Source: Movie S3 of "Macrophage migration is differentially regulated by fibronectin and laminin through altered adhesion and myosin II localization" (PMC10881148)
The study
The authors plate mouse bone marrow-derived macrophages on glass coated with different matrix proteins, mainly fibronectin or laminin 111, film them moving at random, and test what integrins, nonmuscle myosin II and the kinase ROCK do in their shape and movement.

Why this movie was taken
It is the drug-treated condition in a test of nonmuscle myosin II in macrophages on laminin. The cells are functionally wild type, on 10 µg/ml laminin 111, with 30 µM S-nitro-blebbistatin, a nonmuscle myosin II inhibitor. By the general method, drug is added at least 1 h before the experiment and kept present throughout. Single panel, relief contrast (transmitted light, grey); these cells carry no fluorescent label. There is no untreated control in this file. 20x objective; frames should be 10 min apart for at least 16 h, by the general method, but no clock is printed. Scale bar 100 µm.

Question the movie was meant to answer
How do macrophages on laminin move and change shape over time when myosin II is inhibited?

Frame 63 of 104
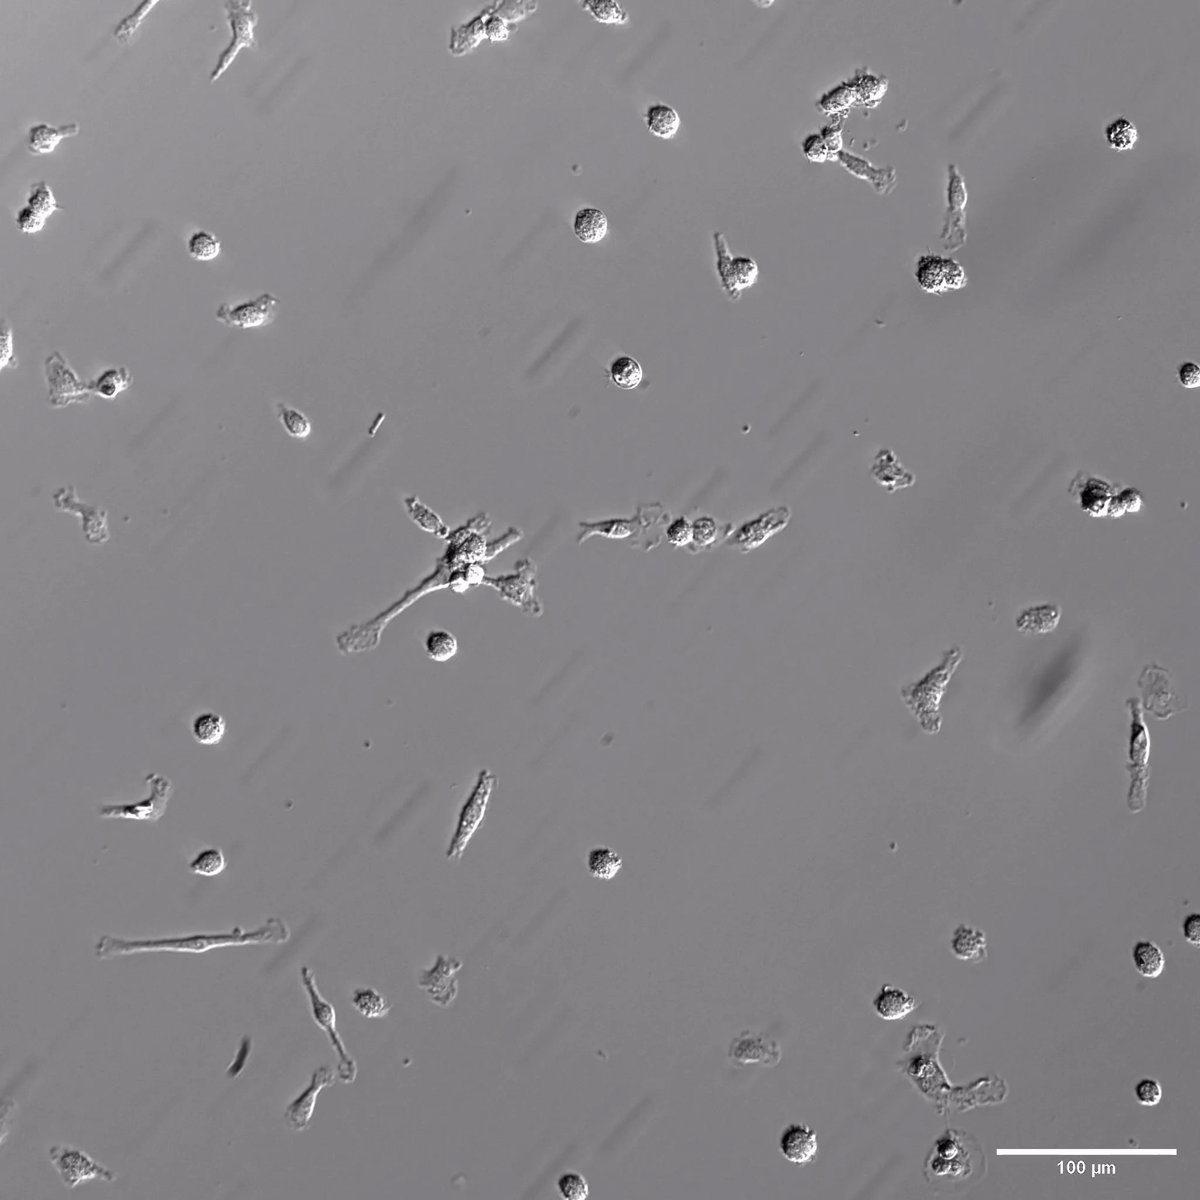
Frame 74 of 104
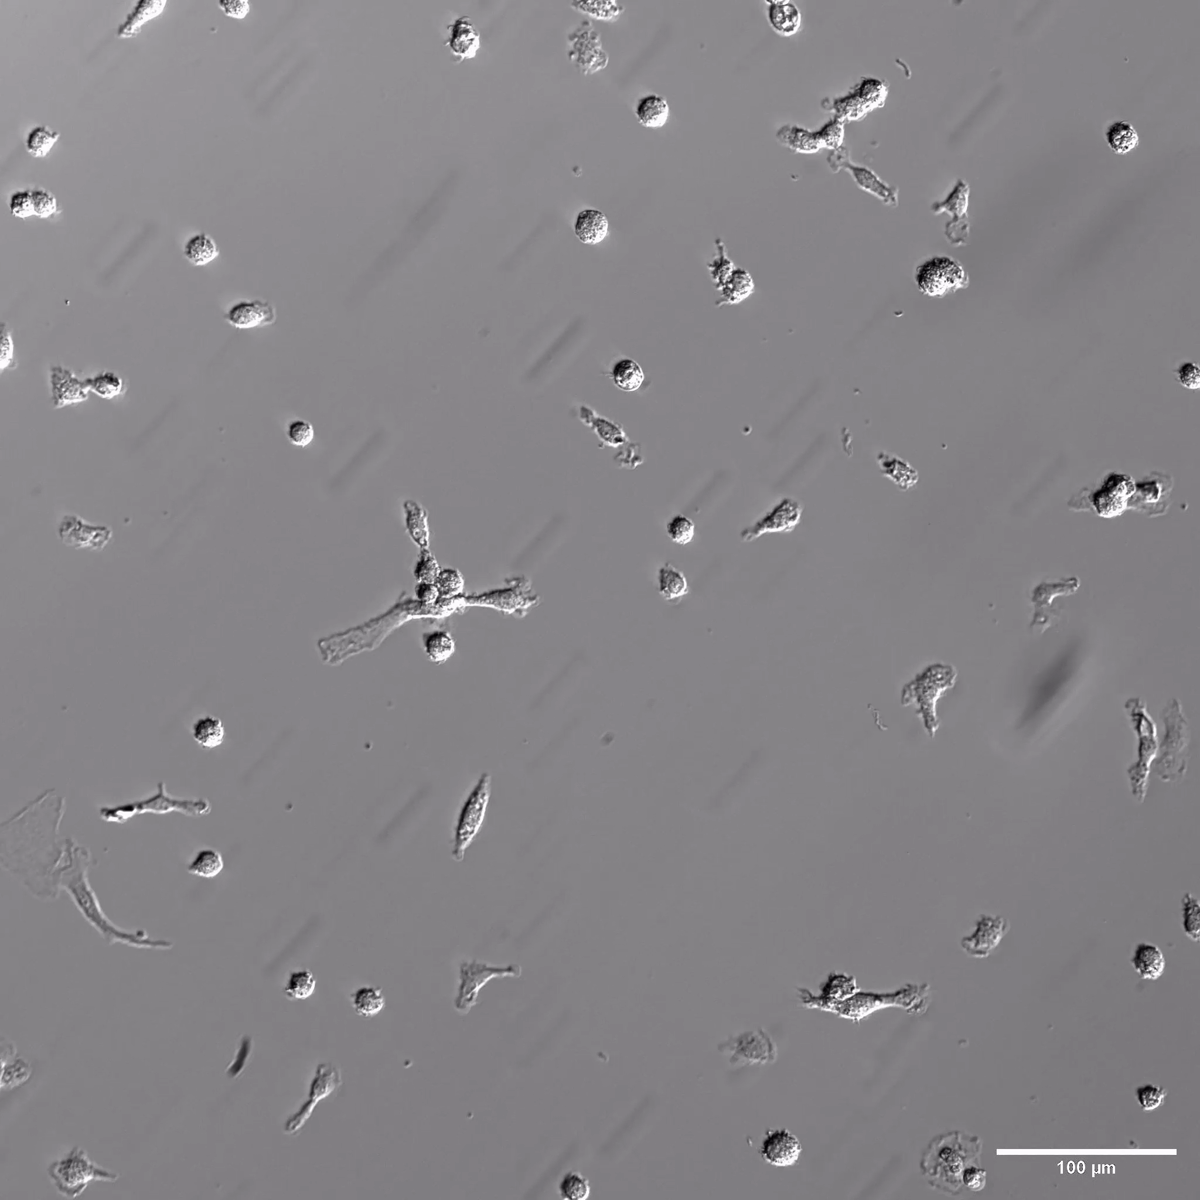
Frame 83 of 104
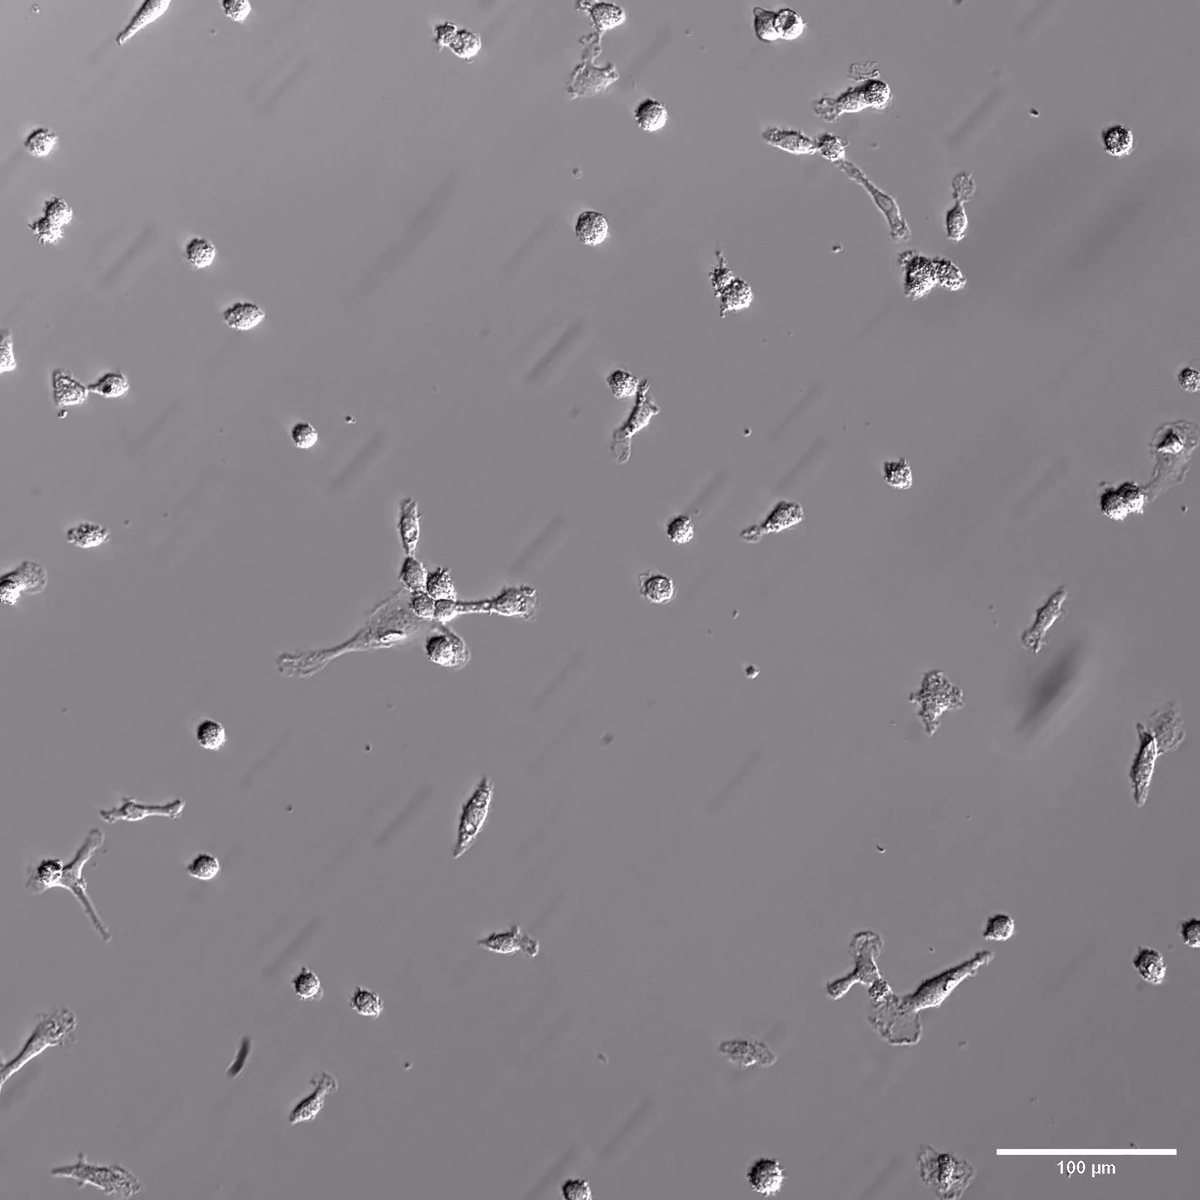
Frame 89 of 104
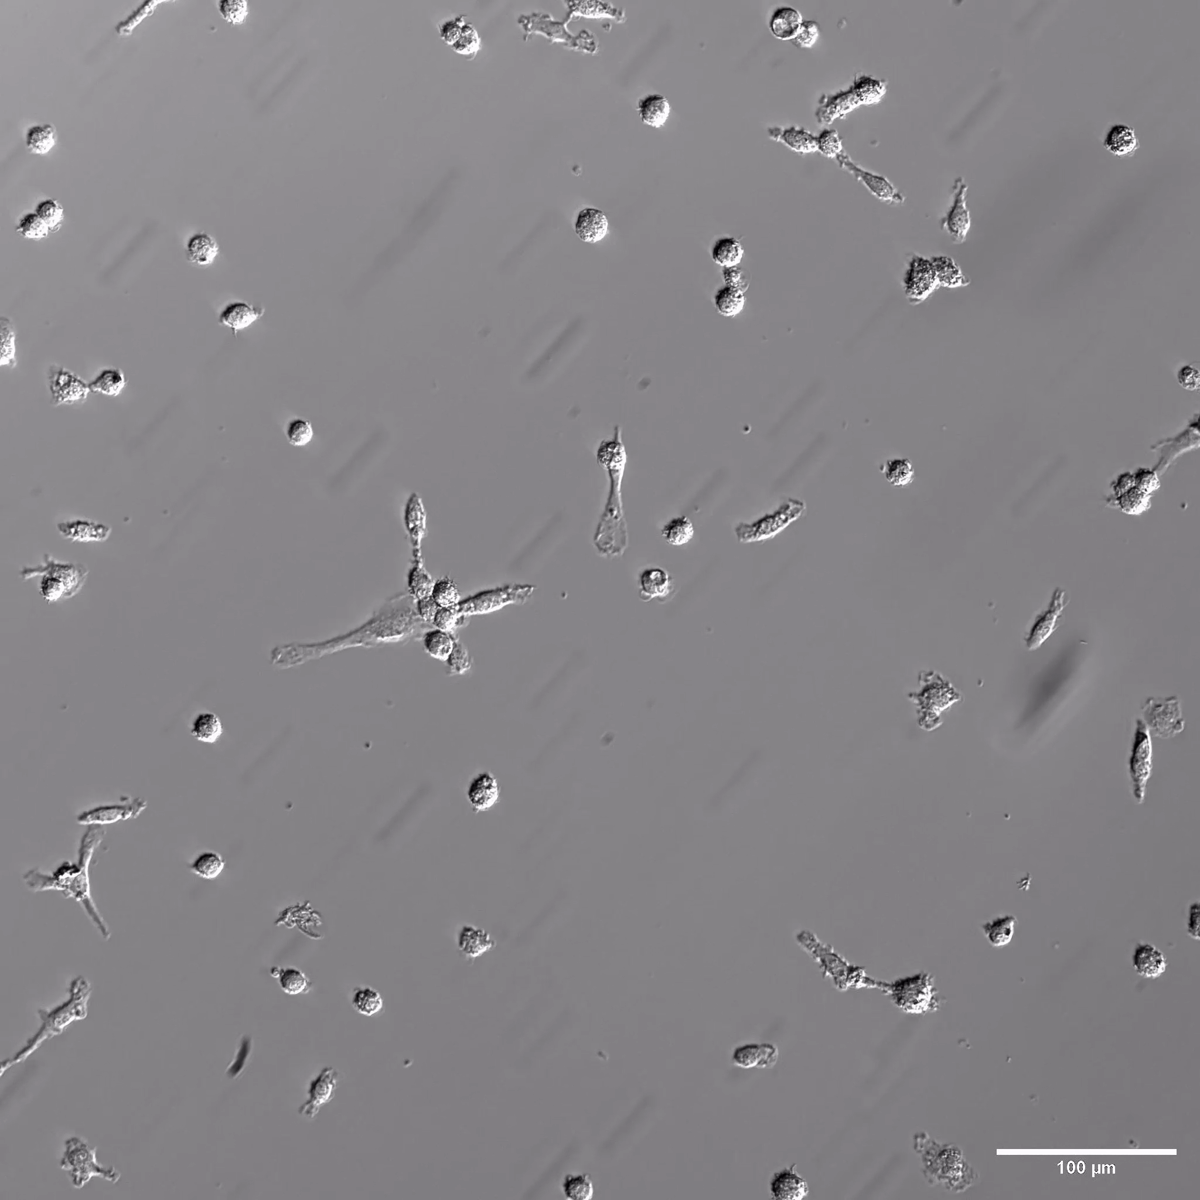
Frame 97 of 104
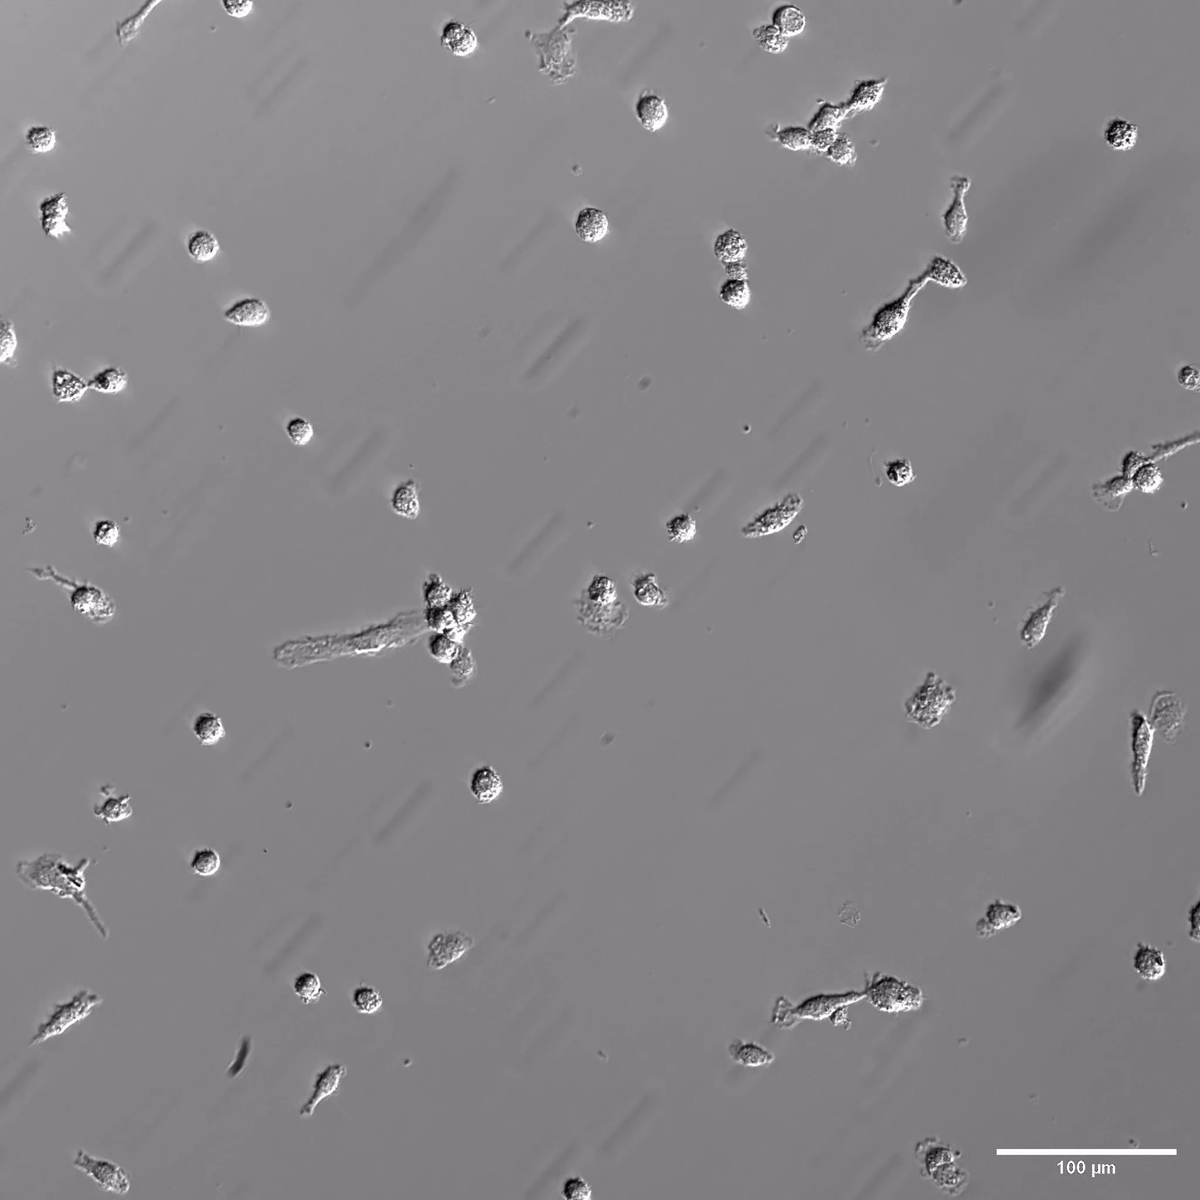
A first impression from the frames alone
Two long-dormant round cells put out a lamella as a spread neighbour arrives. Two round cells stay almost still for hours and then show thin lamella-like margins at about frame 80. One has just been approached by the crawling cell. The other, below the cluster, has just been reached by the cluster. Contact may restart actin protrusion, by local Rac signalling or by giving a weakly attached cell a surface to pull on. If so, the late round state is at least partly reversible quiescence rather than death, and cell–cell contact could be one way out of it. A neighbour's thin lamella sliding under the sphere would look similar.

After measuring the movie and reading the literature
A dying cell's bubbles mistaken for renewed crawling
Of two round macrophages thought to start moving again when a neighbour touched them, one most likely bursts and dies before any visible contact and is then carried off, while the other stays round as a neighbouring cell appears to push its thin edge past it.

The first reader saw thin margins on two long-round macrophages near frame 80 and proposed that contact had woken them. Margins are there in 2 of 2 cells; in 0 of 2 do they lead to respreading. The decisive tests, a viability dye and a mosaic membrane label, do not exist for this film, and no population test of contact was run.

The upper cell had been an ordinary spread macrophage until about frame 21, then rounded into a smooth, glossy sphere. Its core contrast was flat (SD 75-80) from frame 60 to 78 and fell to 55 in one step at frame 79. Two smooth, clear bulges appeared at opposite poles, thinned to faint rings and faded. Lamellae of these cells are flat and ruffled; this looks like a cell whose membrane has given way. The neighbour was about 15 um away one frame before, and 3-11 um away, by threshold, when the change was first visible. Visible touch came at frames 82-83. The sphere then moved with the crawler about 130 um and never spread again. Against this reading, the mask area did not collapse at frame 79, the rings fit a circle poorly, and a brief touch between frames cannot be excluded.

A screen of 32 stationary round tracks found one more such event, at the right edge at frame 81: sudden contrast loss and a thin bubble, with no neighbour in view. The frame cuts that cell. So two cells in this movie look lysed, one without a visible neighbour.

In the lower cell, a process from the cluster arrived at frames 74-78. The thin edge was continuous with it and by frame 85 was a separate elongated body; the round cell stayed round beside it. Its image match did fall after frame 84, which overlap or rotation could cause. A touch or near-touch at frame 30 had done nothing.

Rounding can be reversible: one cell, round from frame 34 to 48 apart from a shift at 40, re-elongated by frames 54-56 with no contact in view.

The passages and figures of the paper that I read (Fig. 4, Supplemental Figs 2-3) do not mention these events. Ballooning death of macrophages is known. The cause here is untested: blebbistatin is toxic in long experiments, but late rounding also occurs on untreated laminin. Three other movies showed no such lysis, at lower resolution. Low interest.

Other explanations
1. Contact reawakens dormant cells (first reader): about 3% for A, 12% for B. For: near-coincidence with a neighbour's arrival. Against: A changed before visible contact and was passive after; B never elongated or moved off, and a touch or near-touch at f30 did nothing.
2. Contact or proximity triggers A's lysis: about 10%. For: neighbour 8-9 um away at f76-77 and 3-11 um at f79; a brief touch inside the 10 min interval cannot be excluded. Against: it was within about 9 um at f68 with no effect; the edge cell changed with no neighbour in view. One case each way: not a statistical test.
3. Blebbing or osmotic bulges on a living cell: about 8%. For: no viability dye; the mask area did not collapse at f79. Against: no recovery or spreading in 25 frames.
4. Focus, drift or splice artefact: under 2%. No global step at f79.
Reversibility in general: 1 cell (near x 650, y 130) was round f34-48, apart from a shift and slight pear shape at f40, ruffled from f49 and was elongated by f54-56 with no contact in view. It shows that respreading can occur without visible contact, in one cell that may not have been fully dormant.

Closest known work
Nearest opened: PMC5216131. Mouse macrophages given etoposide or virus progress from apoptosis to ballooning secondary necrosis that depends on DFNA5, with time-lapse. Same: macrophages and balloon morphology. Differs: stimulus and molecular proof; no apoptotic blebbing was seen here at 10 min sampling. Left as new: nothing about the death itself; only an incidental case of a corpse carried about 130 um, n = 1.
PMC5752838 (opened): review of membrane rupture and secondary necrosis.
PMC4886532 (opened): blebbistatin is cytotoxic in long-term experiments even without irradiation. A possible contributor; this paper used S-nitro-blebbistatin.
PMC7262594 (not opened; abstract only): distinct modes of corpse engulfment by Drosophila macrophages; here no engulfment is resolved.
One search for contact-induced macrophage spreading found nothing matching.

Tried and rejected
Contrast-loss screen of 32 stationary round tracks (at least 10 frames each): nine hits. Two are lysis-like (cell A f79, edge cell f81). Seven are not counted as lysis: ruffling, moving or re-elongating cells, and one small round cell displaced as a spread cell arrived; none showed a bubble in the strips, but the f20 hit was viewed only from f22. My first report listed three as unclassified; two of these (f56, f61) are in fact in the strips. Time-shuffled contact test: not run, so no rate of respreading with or without contact is claimed. Rounding as a drug effect: round objects rise 12 to 22 per frame here but also 6.5 to 25 in untreated laminin, so late rounding alone does not indicate drug toxicity. Vertical extents below cell A at f80-82 rejected because they include the neighbour.

